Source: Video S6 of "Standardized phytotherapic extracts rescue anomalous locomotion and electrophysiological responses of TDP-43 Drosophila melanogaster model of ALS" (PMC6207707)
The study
The authors use an ALS model in which the fly TDP-43 homologue, TBPH, is partly depleted in motoneurons by RNAi driven by D42-GAL4 (called "TDP-43 mutants"). They test how adult feeding with plant extracts, Mucuna pruriens (Mpe) or Withania somnifera (Wse), affects climbing, activity, sleep, flight-muscle recordings and behaviour under volatile anaesthetics.

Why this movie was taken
It is one of a set filming flies given diethyl ether or chloroform vapour; the others show untreated TDP-43 mutants, GAL4 controls, Shaker (SH) flies and extract-treated mutants. This one is listed as an Mpe-treated TDP-43 fly given ether (extract at 0.1% w/w in food; only males were used in the study). The main text cites the two treated-fly videos in a different order, so the extract could be Wse. Single panel, ordinary colour video of one fly against a dark blue-green background; no fluorescent marker, label, clock or scale bar. Age, exposure time and frame rate are not stated for the video; about half of the 751 frames are repeats.

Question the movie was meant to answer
What movements, if any, of the legs or the rest of the body does this fly make after ether is supplied?

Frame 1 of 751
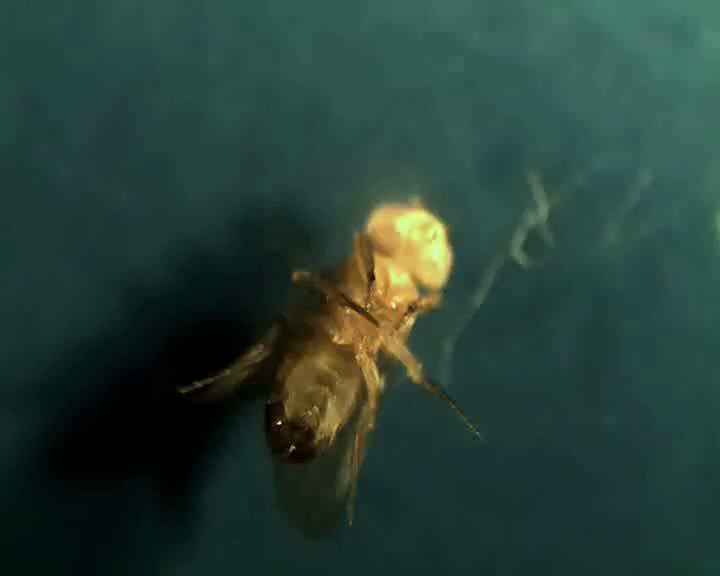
The fly lies on its back and has lost normal posture, probably because ether vapour has already suppressed the circuits for standing and righting, although exposure time is not given. Its underside faces us, with the leg bases meeting on the thorax, some legs folded over the body and others stretched toward the rear, and the wings spread. The dark, blunt abdomen tip fits a male.

Each leg is moved by muscles driven by glutamatergic motoneurons in the thoracic ventral nerve cord, which normally fire in patterns set by local circuits, leg sensory feedback and descending brain commands. In this fly, D42-GAL4 drives RNAi that partly depletes TBPH, an RNA-binding protein that motoneurons need for healthy synapses; the food contained a plant extract, listed as Mucuna.

Ether generally quiets central neurons, so a deeply anaesthetised normal fly should be still. Shaker flies, known from other work, shake their legs under ether because loss of a fast potassium current leaves motor axons and terminals repolarising poorly and releasing excess transmitter. Leg movement here could therefore expose motor hyperexcitability, though light anaesthesia or recovery could also produce it. One frame cannot show whether the legs are moving.

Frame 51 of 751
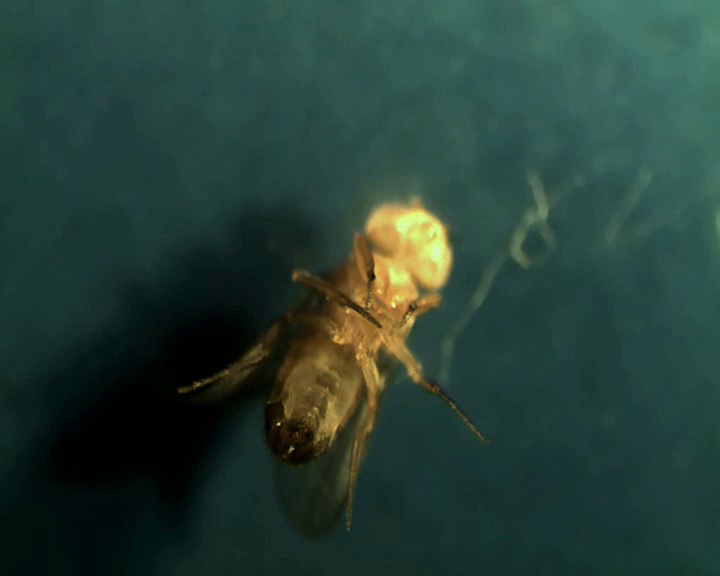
The fly's leg motor system is almost silent over this interval, as expected if ether is holding down the central circuits that drive the motoneurons. The forelegs stay folded across the thorax, and head, trunk and wings do not visibly turn or bend. The exception is the outstretched leg beside the wing: its distal part slips inward by less than its own width at about frames 29–33 and has returned by about 47. An inward shift that reverses is more like a weak twitch in one leg than passive settling, although the movement is tiny and the first images are soft.

Holding the rest of the pose need not take motoneuron firing: in flies whose motoneurons were all silenced, passive forces in muscles and joints set leg posture almost regardless of gravity (PMC12324252). Vigorous Shaker-like shaking of several legs should have left them in differing positions, so there is no sign of it yet, although very brief tremors could be missed. This stillness alone cannot be credited to the extract, since ether would also quiet a normal fly.

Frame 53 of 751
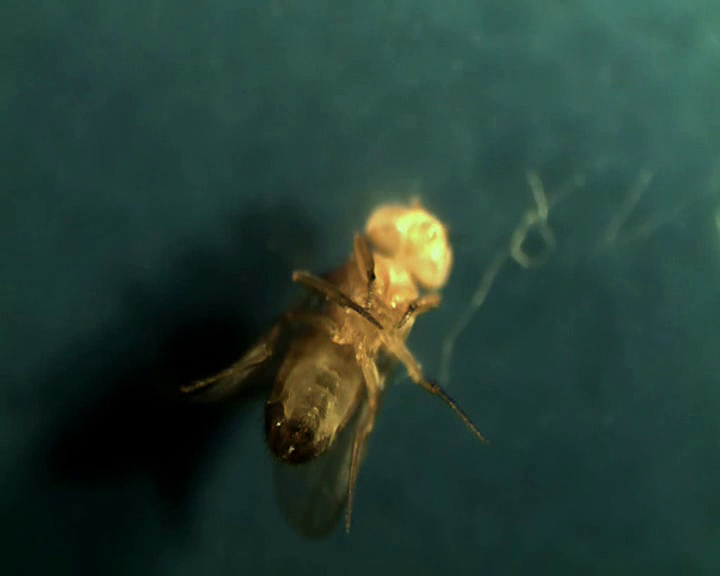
The outstretched leg beside the wing again lies slightly nearer the body: its foot has drawn in by less than the width of the leg over two frames, while the folded forelegs, the head and the opposite leg stay in place. The shift is similar to the small inward slip earlier in the clip, so this leg may be twitching repeatedly at low amplitude while ether holds the rest of the motor system quiet. The whole picture is redrawn at this same moment, so the smoother look of the leg says nothing about its speed.

If the shift is real muscle action, the likeliest source is a brief burst in one or a few motoneurons of that leg. In fly legs a single spike in a fast flexor motoneuron is enough to produce a measurable tibial movement (PMC7347388), so very little activity is needed. The burst could start in the ventral nerve cord, if anaesthesia is incomplete, or in a hyperexcitable motor axon or terminal; passive recoil also remains possible. Nothing here resembles the repeated multi-leg shaking expected of a Shaker fly.

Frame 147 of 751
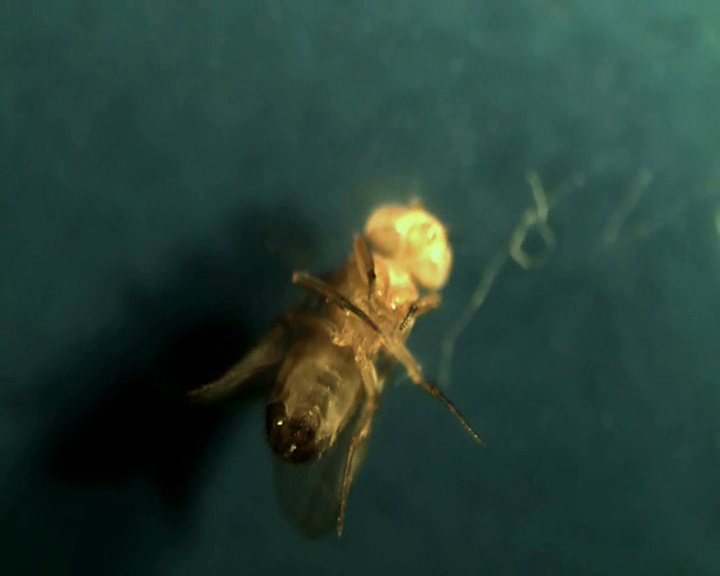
The fly's leg beside the wing keeps twitching and then starts a stronger inward pull, and other limbs shift too, so motor output is probably still reaching several leg muscles despite the ether. The wing-side leg wavers by less than its own width, lies furthest out near frame 111, then moves inward from about 129. From about 139 the leg is blurred while the head stays sharp, as if it were moving faster than the camera could freeze, or lifting out of focus. At that moment the thorax rocks slightly and the abdomen tip edges away from the leg, so the leg is probably pushing on the body.

The opposite hind leg creeps toward the abdomen, mostly before mid-interval, and the outstretched leg ahead of it retracts slightly. One foreleg stays folded, but its foot changes position abruptly at about 127–135.

Recurrence makes passive recoil a weaker explanation for the wing-side leg, though slow relaxation could still explain the hind-leg drift. The differing timing suggests local motoneuron bursts rather than a coordinated step or righting attempt. Incomplete anaesthesia and peripheral hyperexcitability both remain possible.

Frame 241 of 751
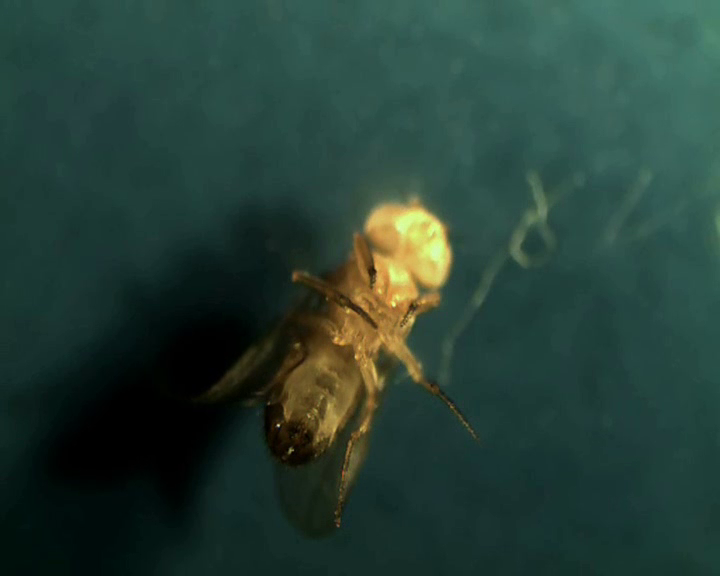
The wing-side hind leg now makes its largest movement so far, so its motor pathway can still produce substantial force under ether. The leg shifts inward and back out along the wing, then jumps clear of the wing between two neighbouring images (177 to 179). It keeps folding in smaller steps, often with a smeared or doubled foot, until its bent joint lies against the flank and its distal part beside the abdomen tip. The abdomen tip had been displaced away from this leg; it swings back as the leg comes free, as if the leg had been braced against the wing and pushing the body.

A flexor burst plus sudden release from the wing would explain the fast start. In flies, large fast motoneurons drive ballistic leg movements and small slow ones drive postural force (PMC7347388), so the jump and the later creep may come from different flexor units. Passive joint tension could help hold the fold.

Other legs are not silent: the foot of the foreleg near the head draws up gradually, while the outstretched leg and opposite hind foot retract only slightly. The main movement is quick but confined to one leg, not rhythmic shaking of many. Lightening anaesthesia and peripheral hyperexcitability both remain possible, and neither reveals what the extract did.

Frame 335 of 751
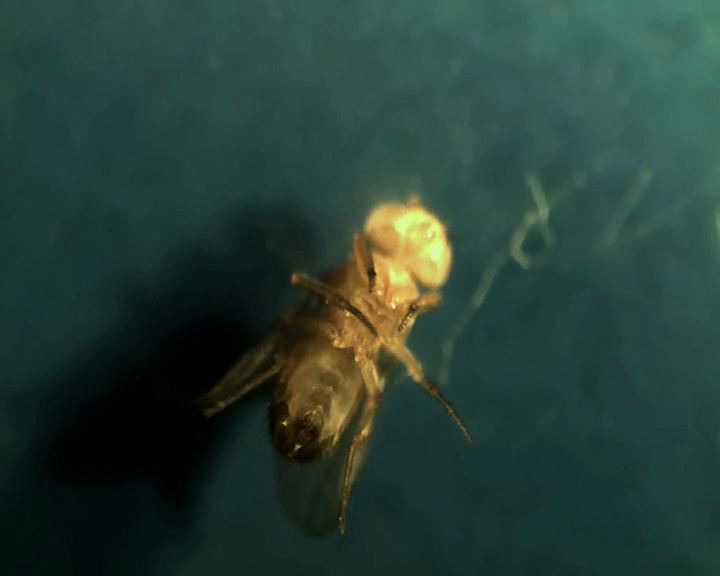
The wing-side hind leg reopens its fold in jerks, so this motor system produces irregular out-and-in movements rather than a lasting flexion. From about frame 247 the leg jumps outward, falls back, and jumps out again, with smeared or doubled images between, until it lies along the wing at 273–285. It slips in and out once more, then holds almost still from about 307 to 333 before jumping inward at the current frame.

Flexor drive probably fell, letting the joint spring open, perhaps helped by bursts in extensor motoneurons; the frames cannot separate these. In denervated locust legs a flexed tibia extends again with no motor activity (PMC3739007), but passive return alone fits poorly with the repeated reversals here.

From about 287 the abdomen tip moves steadily away from this leg, while the head hardly moves. Abdominal muscles could bend it, or the leg, braced on the wing, could be pushing or rolling the abdomen. The outstretched leg retracts a little further, and one foreleg's foot partly re-extends.

Residual ventral nerve cord activity or axonal hyperexcitability could drive this repeated, one-sided movement.

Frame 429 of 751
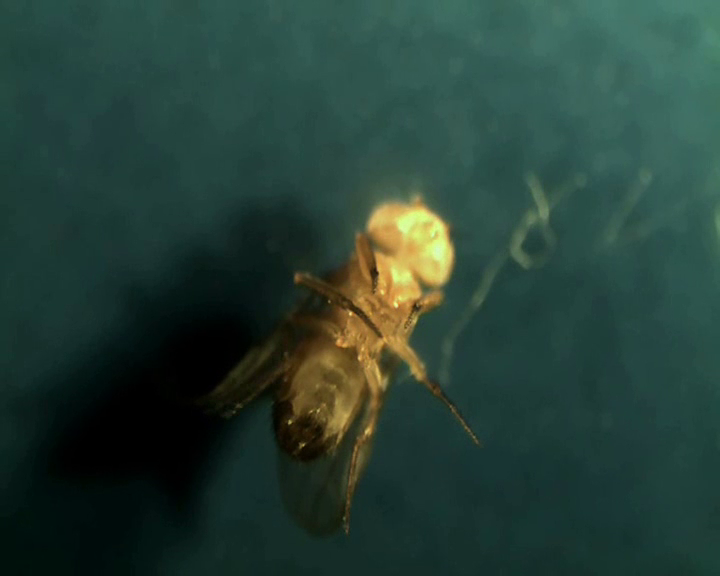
The fly's wing-side hind leg now jerks in and out again and again, so its motor pathway is repeatedly active under ether. Between frames 335 and 429 it moves inward about five times (near 345, 359, 383, 407 and 427) and springs back outward between, each time by one or two leg-widths and often within neighbouring images. In several images, as at 393–395 and 403, the leg is smeared or doubled while the body stays sharp, so it was moving within a single exposure.

Flexor bursts separated by elastic re-extension would produce this pattern. In fly legs, activating the fast tibial flexor motoneuron gives rapid flexions followed by extension, attributed to a resistance reflex (PMC7347388); extensor bursts here cannot be excluded. The strokes are irregularly spaced, and the images are too sparse to give a true frequency.

The abdomen tip continues to move away from this leg, about twice as far as the head, so the abdomen is bending or rolling as well as being carried with the body. The outstretched leg moves little against its own base.

This is repetitive jerking of one leg. It lacks the many-legged shaking of Shaker flies and any righting, but it cannot be called quiet.

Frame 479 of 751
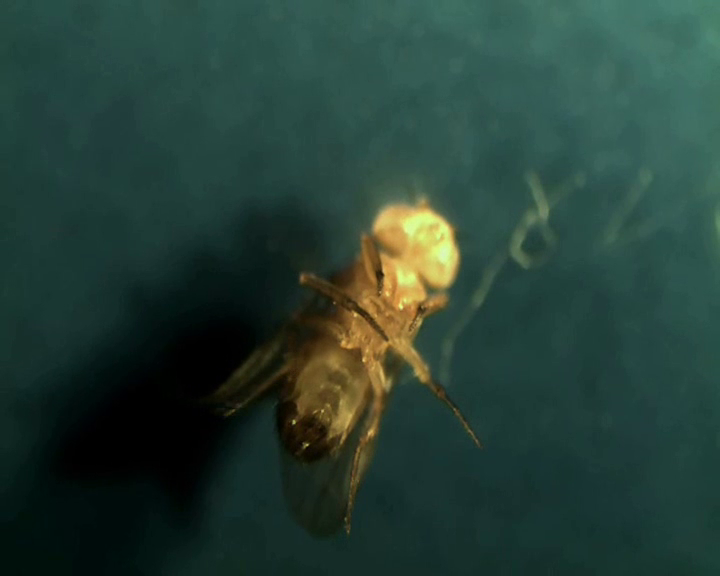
The fly's wing-side hind leg keeps jerking in and out under ether. It snaps inward near frame 441, lies outward at about 445–457, then sweeps inward again by 465–475. Between these poses it dissolves into a fan of faint copies (441–443, 459–463, 469–473) while the wing and body beside it stay sharp, so the fading is motion rather than shadow. There is no full fold against the flank, so motoneuron volleys to this leg are probably shorter than those behind the earlier large flexion, though just as frequent as in the preceding interval.

The head, thorax and abdomen also creep past the stationary fibres, faster toward the end of the interval. The opposite hind foot and the outstretched leg move less than the trunk. The repeated pushing of the wing-side leg against the wing or surface could slide or roll the body this way, as could slow changes in leg or wing muscle tone.

No righting begins. Repetitive activity in one leg still does not separate residual central drive from peripheral hyperexcitability.

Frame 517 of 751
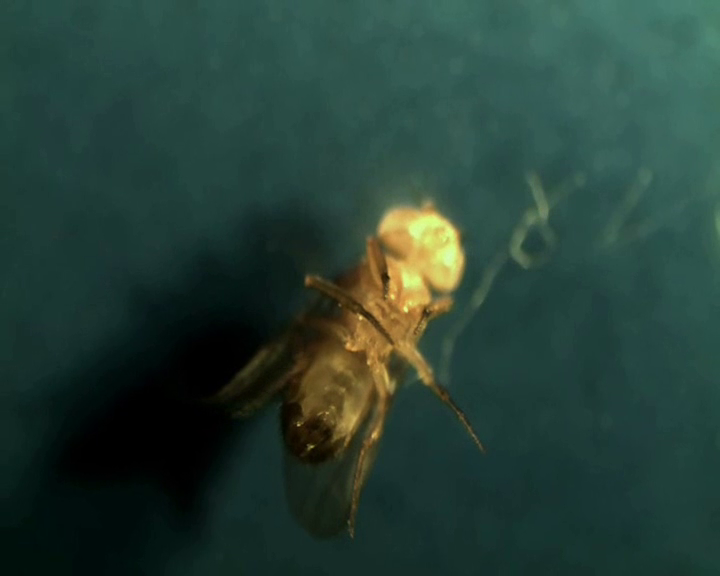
The fly's wing-side hind leg keeps up its irregular jerking under ether. It lies inward early in the interval, moves out near frame 499, breaks into smeared copies at 503–507, reappears sharply further out at 509, then is drawn in again and stays blurred to the current frame. The loss of outline comes with changes of position, so it reports movement. Flexor bursts followed by elastic re-extension remain the simplest reading, with no large fold this time.

The trunk creeps steadily past the stationary fibres, with head, thorax and abdomen travelling together. The opposite hind foot covers about two thirds of that distance, and the tip of the wing behind the abdomen only a small part of it. The trunk therefore slides or rolls over its wing and feet rather than being blown along as one rigid object. The jerking leg probably supplies the push, although a draught could help move so light an animal.

The other legs show no clear joint movement of their own, and no righting begins. Motor output remains confined mainly to one leg, without many-legged Shaker-like shaking.

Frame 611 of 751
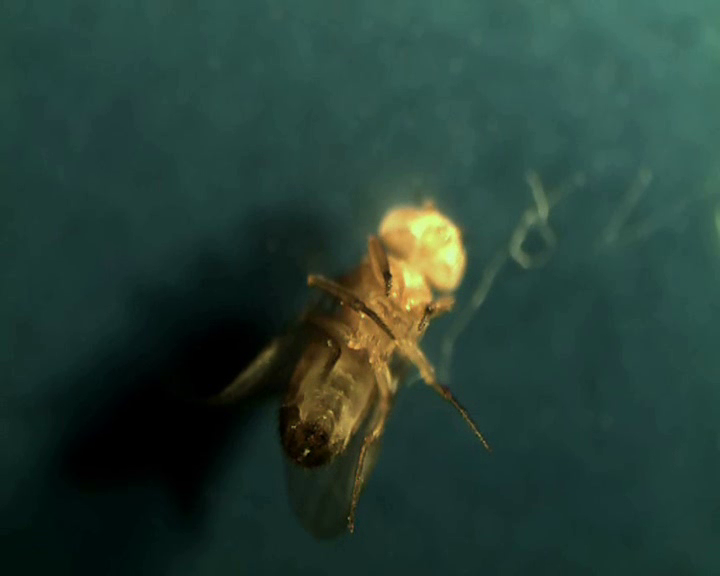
The fly's wing-side hind leg ends its run of jerks with another large flexion, so its motor pathway can still generate strong output late in the recording. The leg reverses several more times along the wing, then between frames 555 and 557 snaps into a fold, with its bent joint over the abdomen's flank and its distal part beside the abdomen. It fidgets there, blurring into a double image at about 569–573. A second jump at 601–603 carries the joint further across the belly, where it stays to the current frame.

The speed of both jumps suggests bursts in fast flexor or leg-base motoneurons rather than a slow build-up; low-rate firing or passive joint tension could then hold the pose.

The body's creep past the fibres stops at about 531, shortly before the fold. The abdomen tip then swings back toward the leg's side while the head's sideways position stays almost fixed. That timing fits a body that was being pushed by the leg while it was braced outward. The outstretched leg and opposite hind foot shift only slightly.

Recurrence of the fold in the same leg supports a persistent local source, but does not distinguish incomplete central anaesthesia from peripheral hyperexcitability.

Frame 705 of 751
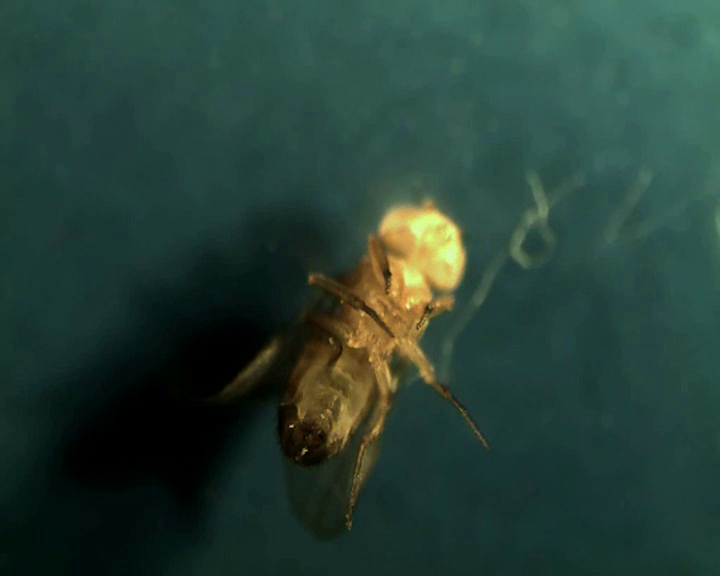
The fly's wing-side hind leg holds its fold through this interval, but it is not silent. The bent joint stays over the abdomen's flank and creeps only slightly further across the belly, with none of the re-extension that followed the first large fold. Beyond the joint, the shank still makes small quick shifts, plainest at about frame 657 and at 681, when it swings toward the midline and is back by 685.

Brief, weak motoneuron bursts would explain these twitches, with passive joint tension, low-rate flexor firing or contact with the abdomen holding the pose between them. The much smaller amplitude could mean weaker volleys, or a leg at the end of its range and pressed against the body.

The abdomen tip relaxes a little further toward the leg's side, and the opposite hind foot settles slightly, both gradually enough for passive settling or changing muscle tone. The head and forelegs change little.

Motor output has dropped from repeated jerks to small local twitches, with no Shaker-like shaking of several legs or attempt to right. This does not show whether anaesthesia has deepened or whether the extract contributed.

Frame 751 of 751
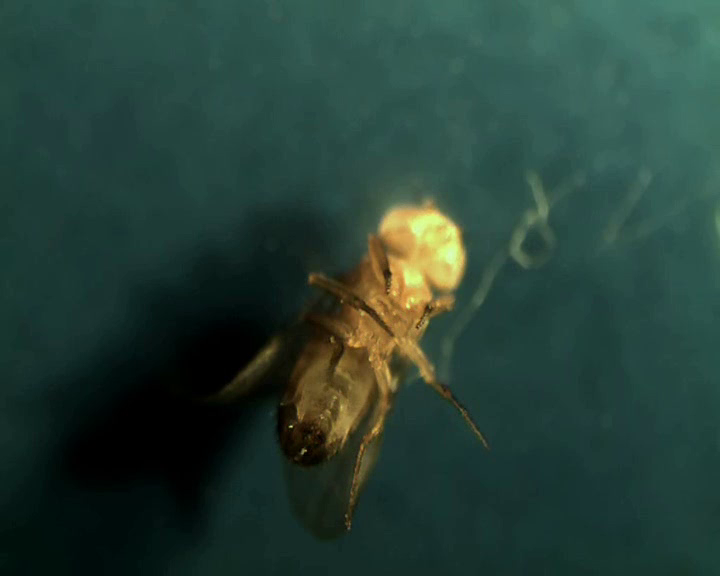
The fly's motor system ends the recording with small twitches confined mostly to the folded wing-side hind leg. Its bent joint stays over the abdomen's flank, but the shank beyond it changes angle several times: near the midline at about frames 713–719, shortened at 721–729, swung toward the flank at 741–743, and near the midline again in the final frame. The last frame is also a redrawn picture, so its blur adds little, but the earlier changes show that weak motor output continues. The opposite hind foot and outstretched leg barely change, and the head and thorax stay still, without righting.

Over the whole movie, this fly moves mainly one leg under ether: early twitches, a fast flexion and jerky re-extension, a long run of irregular in-and-out jerks, a second fast fold, then small twitches. Some motor output therefore survives the anaesthetic. It is repetitive but lacks the many-legged shaking expected of Shaker flies. Whether it arises in the ventral nerve cord or in hyperexcitable motor axons remains open, and any extract effect needs the untreated mutants and GAL4 controls for comparison.

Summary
Leg motoneurons carry commands from the ventral nerve cord to leg muscles. Ether normally quiets the central circuits, while hyperexcitable motor axons, known from Shaker flies, can still drive shaking. This fly, with TBPH partly depleted in its motoneurons, lies on its back throughout and never rights itself. Frame rate is unknown, so times are frame numbers; a new image arrives only about every four frames.

The hind leg beside the wing twitches slightly at first (29–33, possibly 53) and pulls inward from about 129. It jumps clear of the wing at 177–179, folds against the flank by 241 and re-extends in jerks by 273–285. From 335 to 555 it jerks in and out irregularly, with at least ten reversals. It snaps into a second fold at 555–557, jumps further across the belly at 601–603, and then makes only small twitches. The other legs barely move, apart from slow shifts of the opposite hind leg and outstretched leg and small foot movements in one foreleg. The abdomen tip swings away from the active leg from about 287, and the whole trunk creeps past the fibres until about 531. Motoneuron bursts probably drove the jerks, with passive tension helping hold or reverse them.

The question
After ether the fly makes repeated, mostly one-legged movements. The hind leg beside the wing twitches, folds twice in fast jumps (179, 557) and jerks in and out between 335 and 555. The abdomen tip and trunk also shift, probably pushed at least partly by that leg. I saw no shaking of several legs together and no righting.

The movie answers partly. Quick movement is real: the leg smears within single images while the body stays sharp. Its true frequency cannot be read from so few distinct images. When ether was supplied is not shown. In the companion videos, the untreated mutant makes abrupt jerks of legs and abdomen together, while a GAL4 control under ether also swings out a hind leg and moves its forelegs and head. Some leg movement is therefore not special to the mutant. Single flies cannot show an extract effect, and which extract this fly received is uncertain; if treatment reduces movement, it has not abolished it here.

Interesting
1. Activity is concentrated in one hind leg, although D42-GAL4 targets motoneurons broadly. This could mean a local source, injury to that leg, or the other legs being restrained by posture. The asymmetry is clear; its cause is uncertain. Film many flies at high speed, score each leg, and cut that leg's nerve: activity surviving the cut would point to a peripheral origin.

2. The run of jerks (335–555) stops when the leg folds for the second time, leaving small twitches to the end. The drive may have weakened, or the folded leg may be at the end of its range and pressed on the abdomen. The change is clear; I cannot choose a cause. Record leg-muscle potentials through the fold: unchanged bursts would favour mechanical restraint.

3. The abdomen tip moves away from the active leg from about 287, before the head moves, and swings back from about 541 as the leg folds. The leg may be levering the body off the wing, abdominal muscles may be bending it, or a vapour draught may help. The timing is clear; leg pushing is my guess. Repeat with a dead fly under the same vapour flow, and with a tethered fly whose leg cannot reach the wing.

